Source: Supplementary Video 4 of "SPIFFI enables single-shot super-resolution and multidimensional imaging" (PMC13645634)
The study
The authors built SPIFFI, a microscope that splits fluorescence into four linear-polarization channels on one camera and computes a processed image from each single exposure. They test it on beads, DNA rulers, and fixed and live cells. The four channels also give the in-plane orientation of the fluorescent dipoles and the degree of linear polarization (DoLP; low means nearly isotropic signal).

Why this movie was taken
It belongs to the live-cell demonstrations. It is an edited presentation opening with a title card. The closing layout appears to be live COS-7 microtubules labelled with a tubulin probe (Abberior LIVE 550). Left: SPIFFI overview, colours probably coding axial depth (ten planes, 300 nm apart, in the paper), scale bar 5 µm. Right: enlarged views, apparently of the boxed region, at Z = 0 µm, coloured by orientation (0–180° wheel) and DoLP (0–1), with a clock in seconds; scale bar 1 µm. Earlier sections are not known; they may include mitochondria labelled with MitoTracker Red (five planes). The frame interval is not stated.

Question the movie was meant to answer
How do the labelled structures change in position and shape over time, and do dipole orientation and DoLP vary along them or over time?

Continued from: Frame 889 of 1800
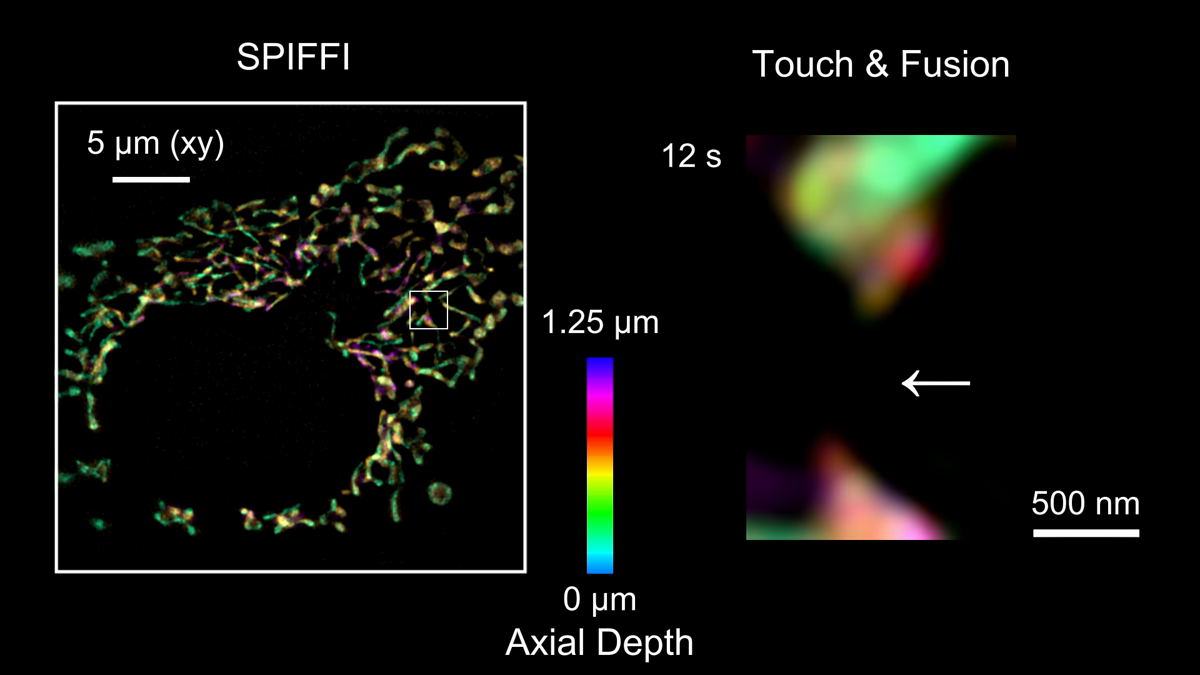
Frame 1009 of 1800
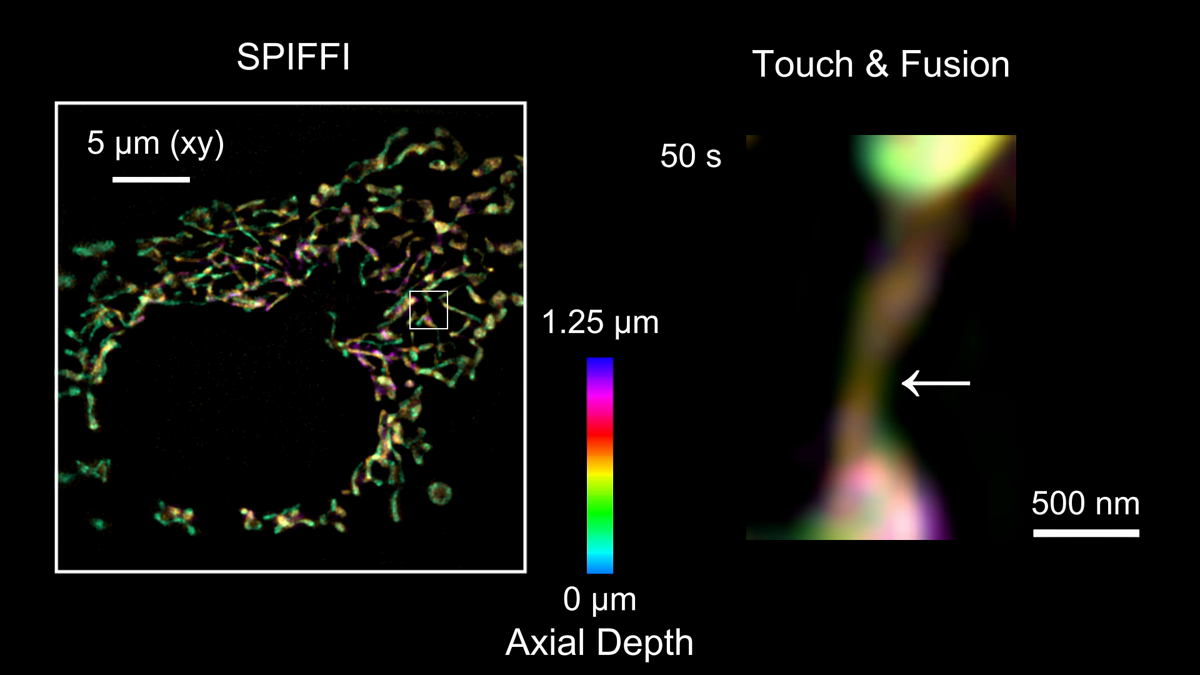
The two mitochondria touch and part at least twice before a longer-lived bridge forms. The upper one's broad body narrows as a thin tubule comes down from it, and the lower one raises a spike at 17 s. A faint thread joins them at 21 s and is gone within about a second. A second dim connection spans 26–29 s, thins at 30 s and is lost by 31 s, leaving a gap of 0.4–0.45 µm through 33 s. The ends meet again at 34–35 s, and by 37–39 s the link has brightened. It lasts through 50 s, first curved and slightly lower than the flanking parts, then straighter, as a tubule under light tension might be.

Such reaching and withdrawing suits dynamic tubulation, in which KIF5B extends and retracts thin tubules that can then fuse (PMC7478960). Brief fusion followed by separation, or 'kiss and run', is also known (PMC3359327). The first two threads are faint enough to be contact, overlap or noise. The 16 s bridge makes fusion plausible, but with both partners labelled neither membrane merger is shown. In the whole-cell sequence seen earlier, this site is open at 76 and 88 s and carries at most a faint thread at 100 s, so the bridge was probably temporary, unless fading hid it.

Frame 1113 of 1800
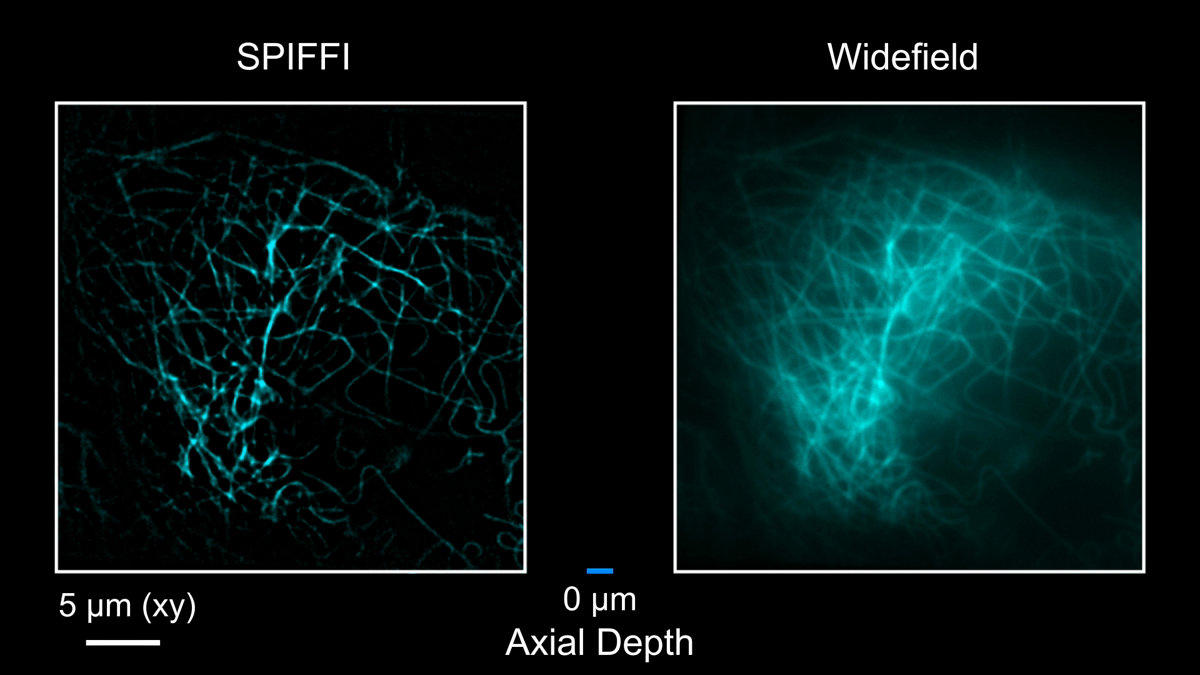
The movie now turns to the microtubules of a different field, almost certainly another COS-7 cell, so nothing more can be learned about the mitochondrial junction and its fusion stays unproven. Here the tubulin probe reveals long, crossing filaments at 0 µm, converging on a dense tangle and on a thick, gently curved strand about 10 µm long. That strand is present in widefield too, so it is probably several microtubules bundled together, by crosslinking proteins or perhaps by a stabilising probe. No clear aster marks a centrosome, although it could lie within the tangle or in another plane.

In the sparser region on the right, single-looking filaments wave and loop. Microtubules are stiff, so such bends suggest compression by motors, actomyosin or growth against obstacles. Some dotted filaments in SPIFFI look continuous in widefield, so their gaps need not be breaks. With one plane and no clock, neither movement nor dye order can be judged.

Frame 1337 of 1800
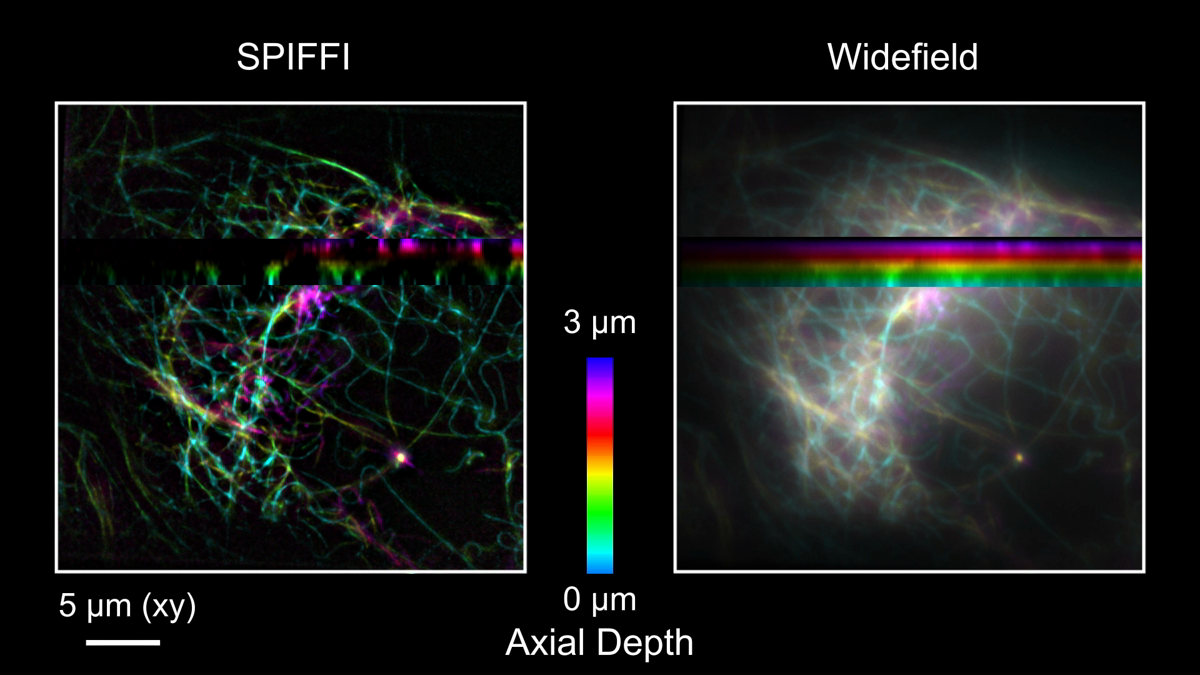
The microtubules form a sloping, layered network about 3 µm deep, and adding planes reveals this depth rather than any growth. Many sparse, looping filaments stay near the bottom, while thick strands on the upper right flank and a dense tuft at the upper end of the long bundle appear mainly above about 2 µm. The sweeping xz section shows low and high signal on the right with a sparsely labelled gap between them, but mostly lower signal on the left. This suggests a thicker cell on the right, with microtubules passing above and below organelles, perhaps the nucleus.

A compact focus sharpens near 1.2–1.5 µm in the sparse region, and several filaments converge on it. This corrects my earlier note that no aster was evident: it could be the centrosome, whose γ-tubulin complexes are known to nucleate microtubules. Its few visible spokes also allow a probe aggregate or simple crossing point.

Without a clock or visible displacement, dynamics remain unknown.

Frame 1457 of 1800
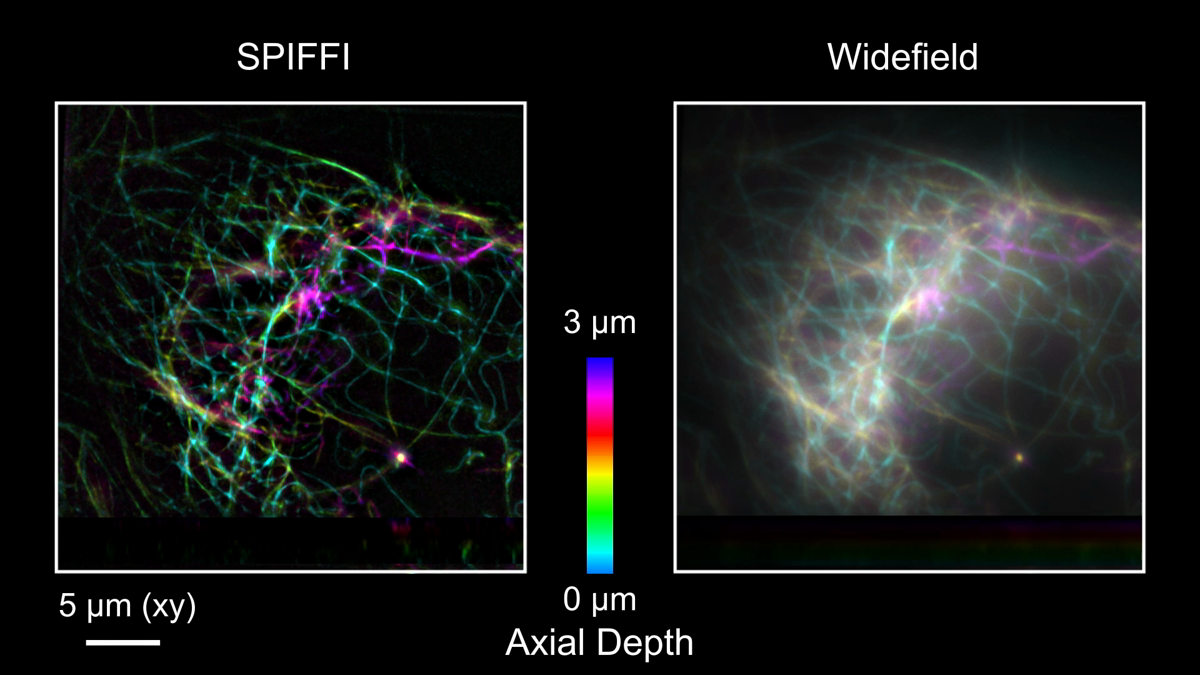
The microtubule network does not visibly move or regrow; a side view sweeping through the cell adds evidence about its architecture. Where it cuts the long bundle, tubulin-probe signal slants from the lower planes up to roughly 2–2.5 µm, so the bundle probably climbs into the dense tuft rather than merely lying beneath it. Further down, the cell's right side keeps mostly low filaments, so the two-layer arrangement I used to call that side thicker is confined mainly to its upper flank. The nucleus could still sit above these sparse filaments, but its outline is not visible.

The compact focus forms an isolated column from about 1 µm to above 2 µm, with little signal beneath it. That raised position suits a centrosome beside or above the nucleus, but axial blur stretches bright objects and a probe aggregate remains possible. Signal becomes sparse and mostly low toward the bottom of the field, probably because the cell thins there.

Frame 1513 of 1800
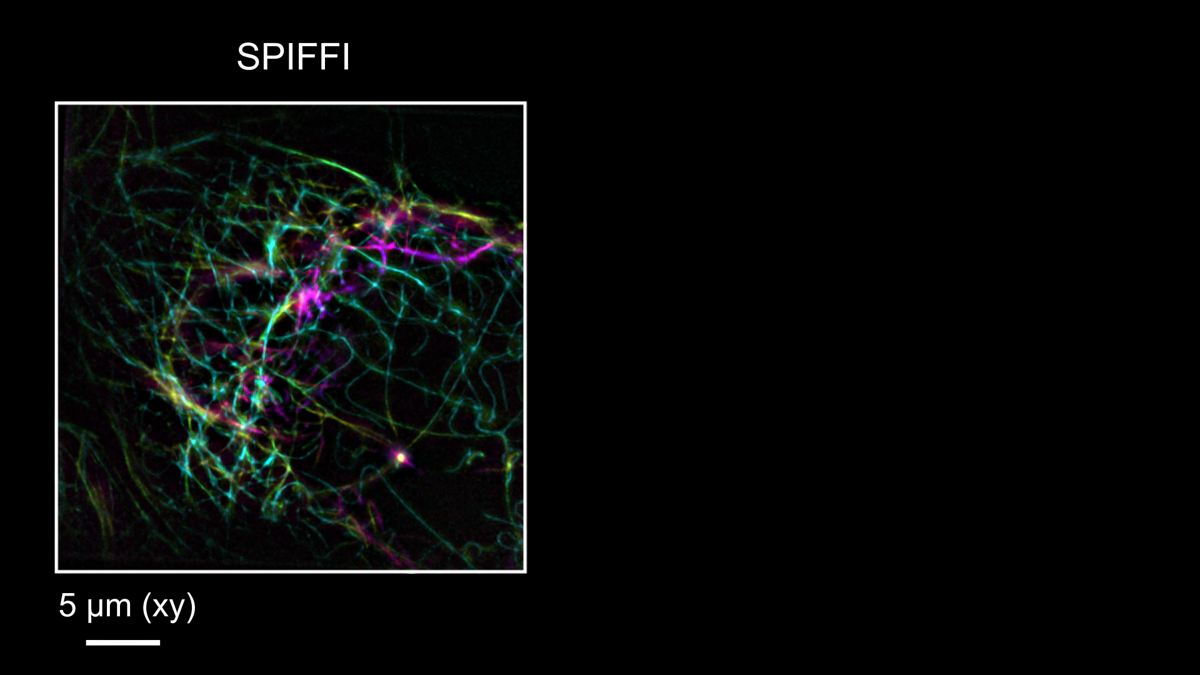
The microtubules hold their arrangement here, and with no clock or visible displacement their dynamics remain unknown. The full overview does correct my last note. Faint strands below the compact focus carry tubulin-probe signal at roughly 2 µm or higher, so the cell need not simply thin there; these could instead be microtubules passing over a raised region, or part of a neighbouring cell.

A region about 4 µm across on the upper right flank is briefly boxed, probably for the polarization close-up. In it, a thick strand at about 2–2.5 µm overlies filaments near the bottom, so apparent crossings there need not be contacts. If the close-up shows only 0 µm, it should mainly follow the lower filaments. Dye held rigidly on their lattice should turn with each bend, while light leaking from the upper strand could mix orientations and lower DoLP without any change in tubulin or dye binding.

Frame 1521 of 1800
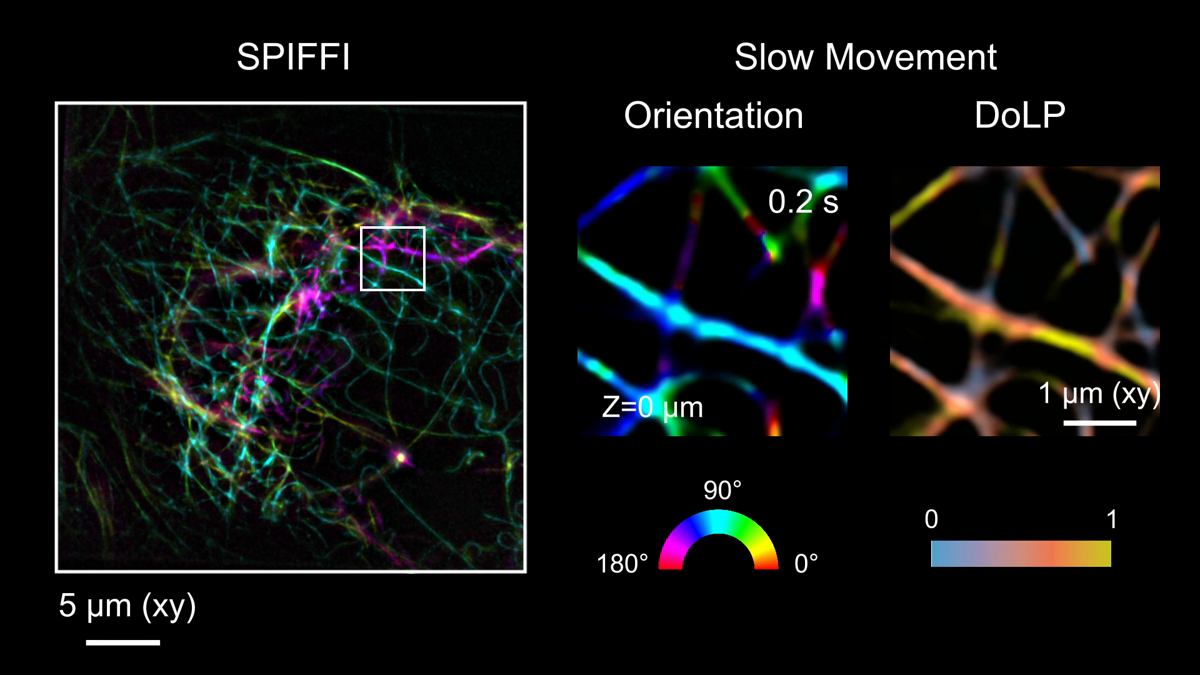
The tubulin probe now reports that its dye is partly ordered on these microtubules. Filaments running in different directions carry different dipole angles. If the wheel follows the image axes, dipoles mostly lie about 55–90° from the filament axis, so nearer across the tube than along it. Probe seated in regular lattice sites could do this, but the offset varies, and on the dim curved filament near the lower edge the angle changes without simply following the bend, so my expectation of strict turning is only partly met.

DoLP is moderate to high along the thick diagonal filament, peaking between junctions, and low on several connecting strands and branch-like meeting points. Overlapping filaments averaging their orientations probably explain the junctions; microtubules tilted in depth, loose dye or leaked light could lower it elsewhere. High values at faint edges may be noise.

"Slow Movement" is the authors' label; at 0.2 s no motion can yet be judged.

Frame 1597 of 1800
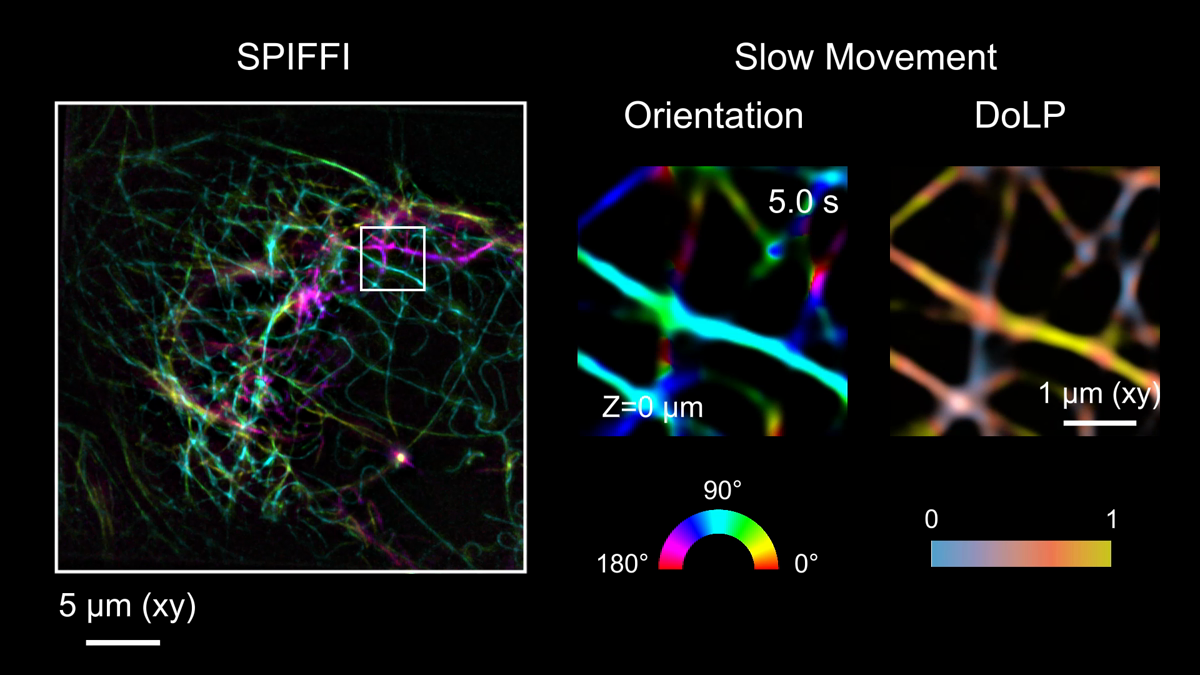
The microtubules hold nearly still over these 5 s: the thick diagonal filament, its connecting strands and their meeting points shift by no more than a few hundredths of a micrometre. Plus ends in other mammalian cells often grow at 0.1-0.3 µm/s, enough to cross 0.5 µm or more of this field, yet no new filament or retreating end appears. These tubes are probably stable, held by their neighbours or damped by a taxane-type probe, although a growing end buried in a bundle would be missed.

Dye order splits the network in two. Along most of the thick filament the dipole angle stays steady and DoLP moderate to high, as expected for probe held on a regular lattice; only its left end swings, between about 55° and 105°. At the short strand on the right and the branch-like tip, where DoLP is low, the angle jumps within a second and back without a matching bend, so weak net polarization and noise explain it better than rotating tubulin. The dim curved filament's lower end flickers too, weakening my earlier use of it against dye following the bend.

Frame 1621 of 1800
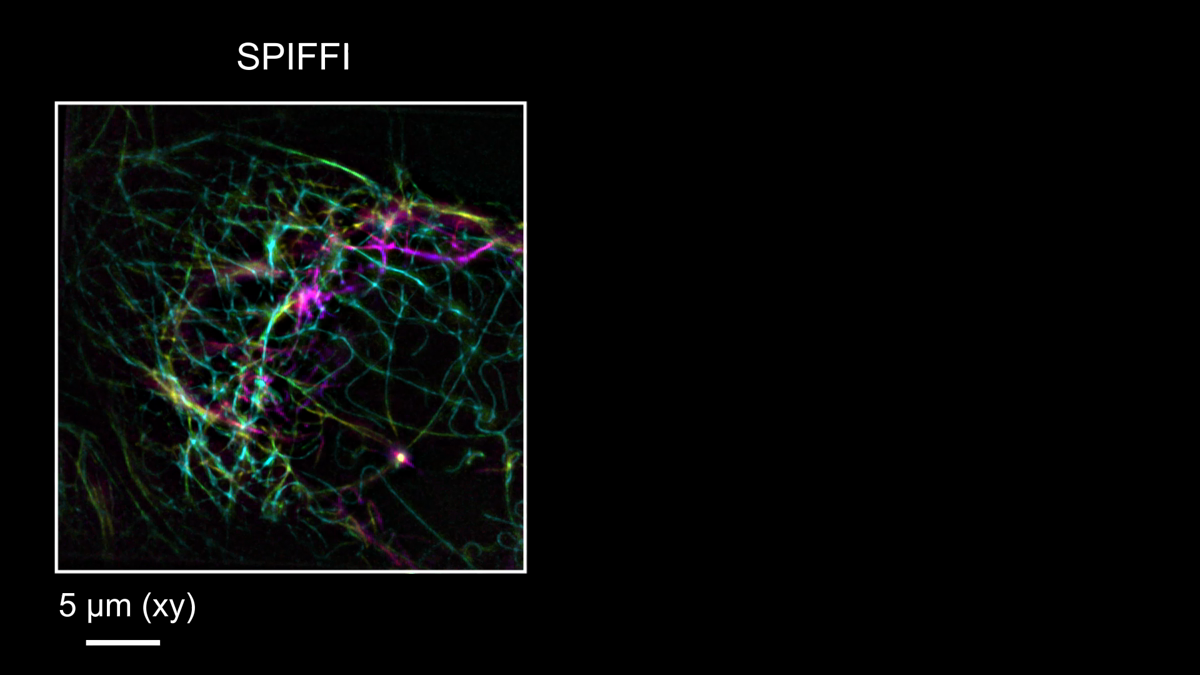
The microtubule network shows no new behaviour here: the tangle, the long bundle and the compact focus keep their places, and with the close-up and its clock gone, the 5 s of near-stillness cannot be extended.

The unboxed overview does help assign the filament just measured. The thick diagonal filament follows the path of a low filament running down and to the right, whereas the strand at about 2–2.5 µm takes a flatter course above it. No matching flat strand crossed the 0 µm close-up, so the ordered dye probably belonged to the lower filament. This weakens leaked light from that upper strand as a general cause of low DoLP, although some could remain at the left end, where the two paths nearly overlap. Crossings within the lower layer, filament tilt and loosely held dye remain better candidates. Whether microtubules elsewhere in this cell are equally still is unknown.

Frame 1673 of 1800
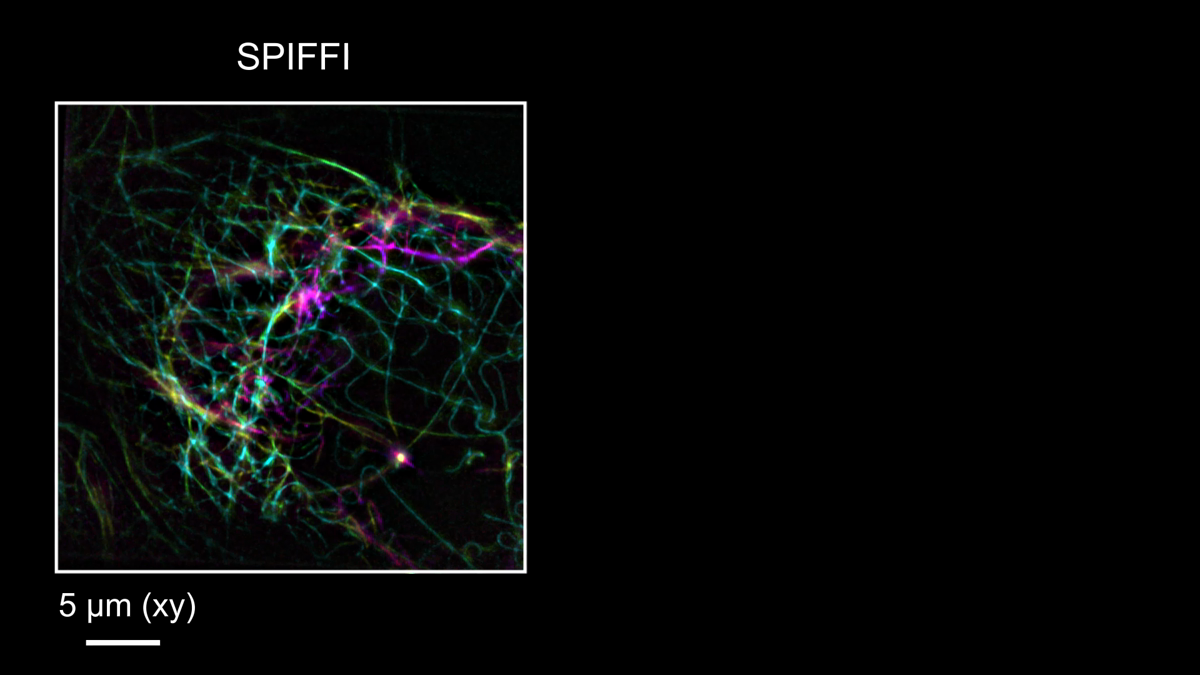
The microtubules again show no displacement or regrowth, and without a clock their dynamics stay unknown. The region now briefly boxed, about 4 µm across, gives a cleaner test than the last site. Beyond the compact focus, it holds a short, S-shaped filament roughly 2-3 µm long, low in the cell, with no visible link to other microtubules. It could be a severed or detached piece, polymer nucleated away from the centrosome, or part of a longer filament too dim to follow.

Microtubules are far too stiff for heat alone to bend a piece this short so strongly, so motors or attachments to surrounding structures probably hold the curve. The brighter, kinked end may be a second overlapping filament. If this piece is only loosely held, it could move more readily than the crosslinked filaments measured earlier. With few neighbours to mix orientations, it should also show more clearly whether dye angle follows bending.

